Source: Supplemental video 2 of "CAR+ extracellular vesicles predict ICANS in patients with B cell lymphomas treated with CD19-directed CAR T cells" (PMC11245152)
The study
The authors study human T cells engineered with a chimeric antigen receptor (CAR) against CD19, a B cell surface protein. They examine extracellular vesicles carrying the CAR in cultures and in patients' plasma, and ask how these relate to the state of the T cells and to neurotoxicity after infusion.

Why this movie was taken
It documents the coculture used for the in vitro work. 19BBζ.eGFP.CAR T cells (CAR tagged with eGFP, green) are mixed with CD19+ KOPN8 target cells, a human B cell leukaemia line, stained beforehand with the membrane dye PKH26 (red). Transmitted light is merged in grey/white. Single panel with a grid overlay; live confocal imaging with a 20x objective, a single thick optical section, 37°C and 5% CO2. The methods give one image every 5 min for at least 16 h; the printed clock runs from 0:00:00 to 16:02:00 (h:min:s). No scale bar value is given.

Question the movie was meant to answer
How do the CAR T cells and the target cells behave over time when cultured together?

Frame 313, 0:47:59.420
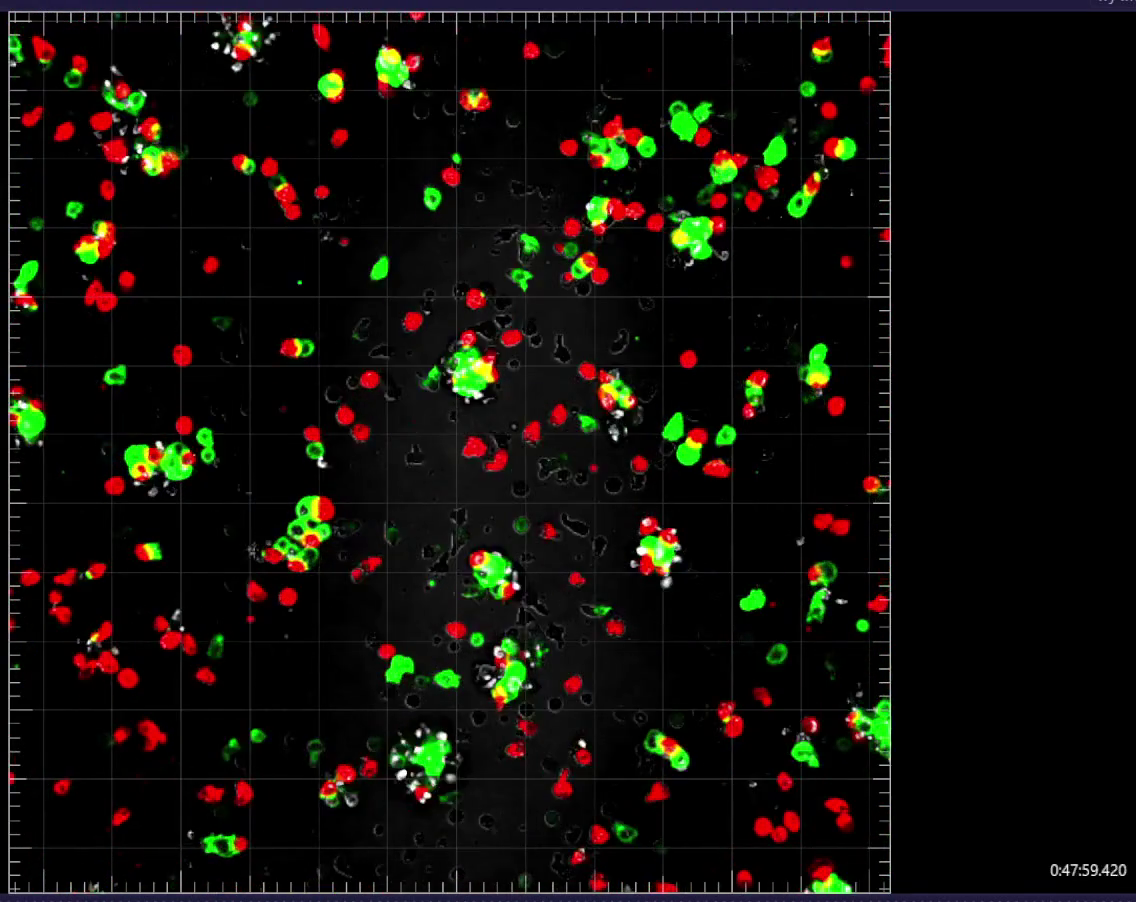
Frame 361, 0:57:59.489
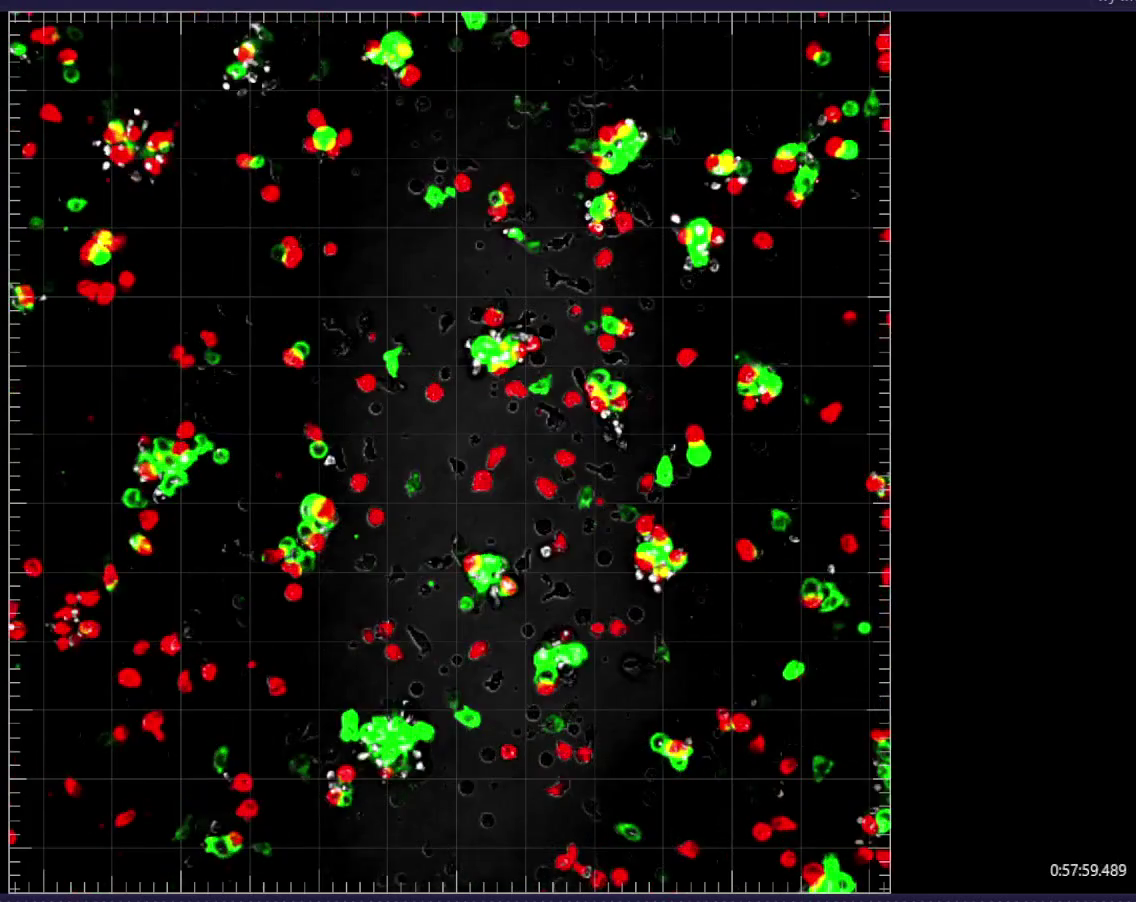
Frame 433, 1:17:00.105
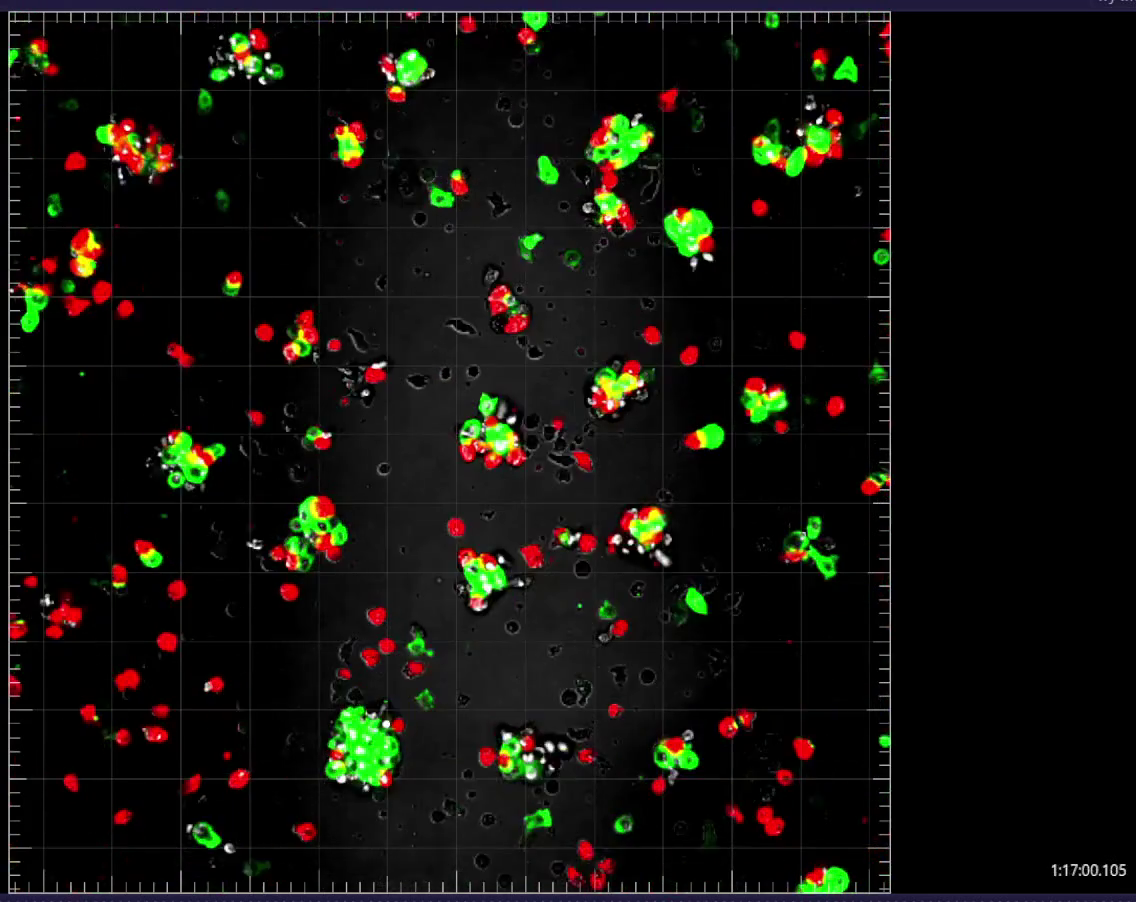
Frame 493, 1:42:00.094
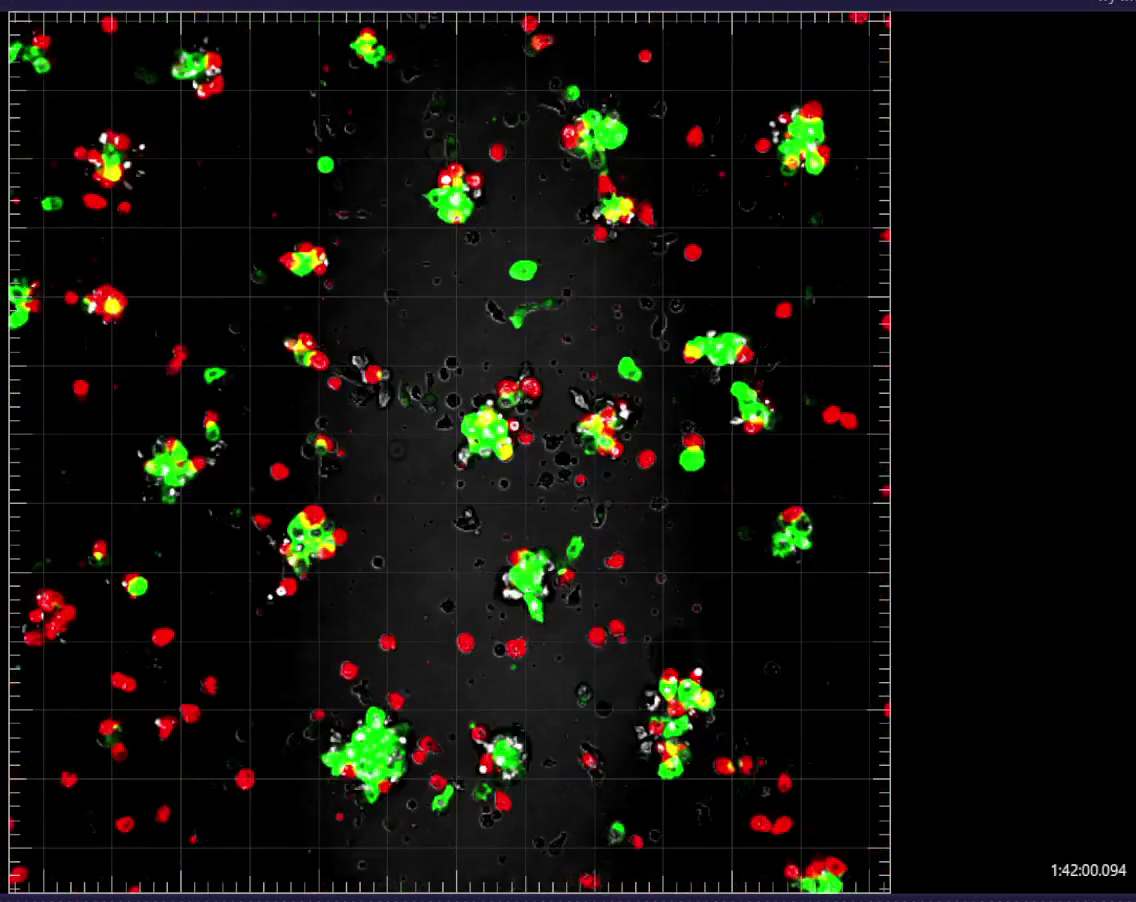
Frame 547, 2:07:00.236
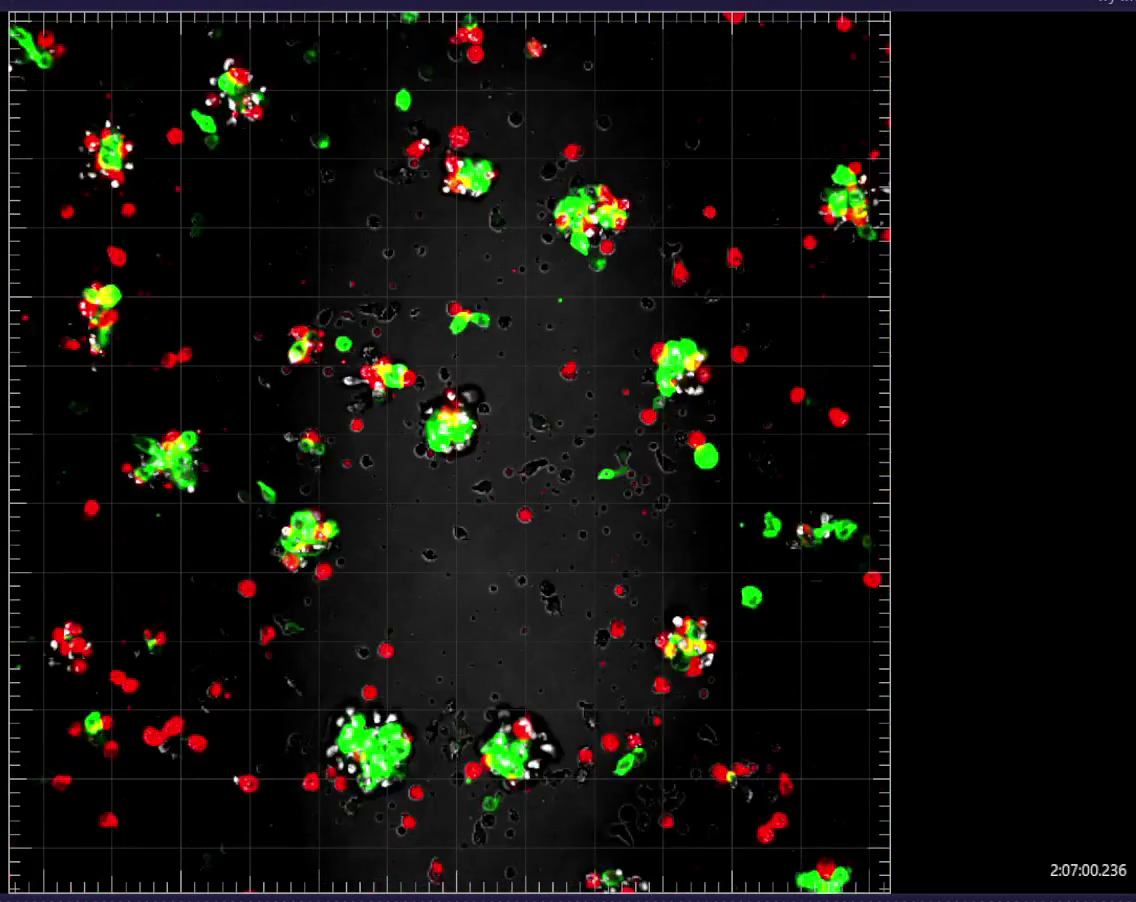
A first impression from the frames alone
A CAR-bright T cell pivots around a stationary target for about four hours without visibly killing it. Seen: from about 0:46 to about 4:27 one round CAR-bright T cell stays attached to one compact target through a narrow overlap zone. The target stays at almost the same place while the T cell changes side, lying beneath it at 0:58, beside it at 1:17-1:22 and beneath it again from 1:42. The earlier notes treated this as a turning pair. The positions instead suggest that the target is the anchor and the T cell moves around it. Established: cytotoxic T cells usually kill within minutes to hours and then detach, and failed killing can prolong the contact. Inference: this may be a non-lytic synapse in a cell with high CAR signal. The T cell may fail to detach, the target may resist, or the target may already be a dead body that keeps its dye. Prolonged CAR engagement without killing could matter for T cell state and for shedding of CAR membrane.

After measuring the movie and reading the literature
T cell clings five hours, leukaemia cell shrinks
One engineered T cell stayed attached to one leukaemia cell for about five hours, but it circled its target only during the first hour, until the target suddenly shrank by a quarter, and then sat almost still beside a cell that may or may not have been dead.

What could not be tested comes first: this movie has no death dye, no calcium or granule reporter and no usable control movie, so target death and T-cell signalling are not shown. A test for generality came out against: of 21 other long pair tracks, 3 had a comparable target shrinkage and in none did turning decrease afterwards. Everything below describes one pair.

The pair is real. The T cell touches the red target at 0:34 and is still with it at 5:27, about 4.9 hours, although from about 4:32 a rosette is attached as well. At 5:32 the T cell has gone and the red body remains.

The target is the fixed partner. Its position varies by 1-3 pixels while the T cell's varies by up to 10. But it was already nearly still before contact, so it was probably stuck to the dish.

Two parts of the observation fail. Pivoting does not last four hours: the T cell sweeps round at 0:34-0:42, rests, then passes over and around the target at 1:02-1:37. From 1:37 to 4:27 it stays within a 48-degree sector. And the target does change: red area is 288-364 pixels in 21 of 21 readings up to 1:32 and 227-269 in 17 of 17 readings from 1:37 to 3:02. Both axes shorten, and an earlier roll-over at 1:07 had not changed the area. Neighbours do not shrink in that interval. Similar falls are uncommon but not rare: 0.7% of windows on slow red cells, 1 of 39 late ones, and 2.1% in engaged pairs.

Death or dying at about 1:35, with the T cell failing to let go, is the best single reading at about 50%. A living, resistant target is the main rival. Tilt out of the optical section or removal of dyed membrane could explain the area step; the paper itself shows CD19 transfer to CAR T cells.

Long contacts are not unique here: 7 of 288 automated pair tracks last an hour or more, 2 last two hours or more, and two other long pairs swivel too. 

The paper shows only stills of this movie and follows no pair in the passages read. Persistent conjugation of non-killing CD19 CAR T cells is published, as is failure to leave killed targets under drug treatment. What remains is a single anecdote of a known behaviour, with no evidence on vesicle shedding.

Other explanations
(1) Non-lytic prolonged synapse with a living target (the reader's): for, the body stays red and whole, and persistent conjugation of non-killing CD19 CAR T cells is published; against, the abrupt lasting shrinkage. About 0.3. (2) Target dead or inert before contact: for, it hardly moved from 0:16; against, it changed shape before 1:32, was larger than the median red cell (about 310 vs 235 px) and shrank only later. About 0.15. (3) Death too late or T cell itself inert: T cell still stretches at 2:32-4:27. About 0.05. Separate question, what caused the area step if not death: tilt or shift out of the single optical section (against: the 1:07 roll-over left area unchanged and area did not recover), or membrane removed by the T cell, since the paper shows CD19 transfer to CAR T cells within 10 min (Supplemental Fig 8A; against: a single step about an hour into contact). Neither excluded; together about 0.3. Exchange of target: under 0.05 up to 3:47, less secure from 3:52 when red neighbours touch it. Field-wide focus, bleaching or display change: about 0.05, neighbours unchanged.

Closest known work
NEAREST: PMC9433104 (opened by passages). CD19 CAR T cells in nanowells: IFN-gamma-only non-killers have the longest conjugation and a subpopulation stays attached throughout; killers detach before target apoptosis. Same: CD19 CAR, single pairs, hours-long attachment. Different: many cells, death and cytokine readouts. What is left as new: only an anecdote (1 pair) of swivelling that stops when the target shrinks, followed by continued attachment.
PMC4979520 (opened by passages): human CTLs normally leave when the target dies; WF-10 treatment impairs it. Same: failure to leave a killed target; different: drug-treated, not CAR.
PMC5978443 (opened): commentary, synapse dwell time correlates with cytokine output; CAR off-rate similar to TCR.
PMC4354371 not available, not read. PMC4288473 and PMC7614748 seen in search only.

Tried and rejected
Against the reading: the sequence shrink-then-still does not generalise (0 of 3 other tracks); engaged pairs show comparable falls in 2.1% of windows; the target was immobile before contact; small size is not a death marker (frozen vs mobile reds 201 vs 224 px at 0:40-1:02, no consistent difference later); median isolated red area in the whole field falls from about 235 to 148 px over 6 h, so the target's slower later decline is not specific. Failed measurements: whole-field drift (unstable); unwrapped rotation (missing values; raw bearings used); automatic step finder on this pair after 3:50 (merging neighbours). Excluded: splices or repeats (180 unique images, consistent clock); field-wide step at 1:35. Not relied on: body identity after 7:52 (about 6 px jump in position).

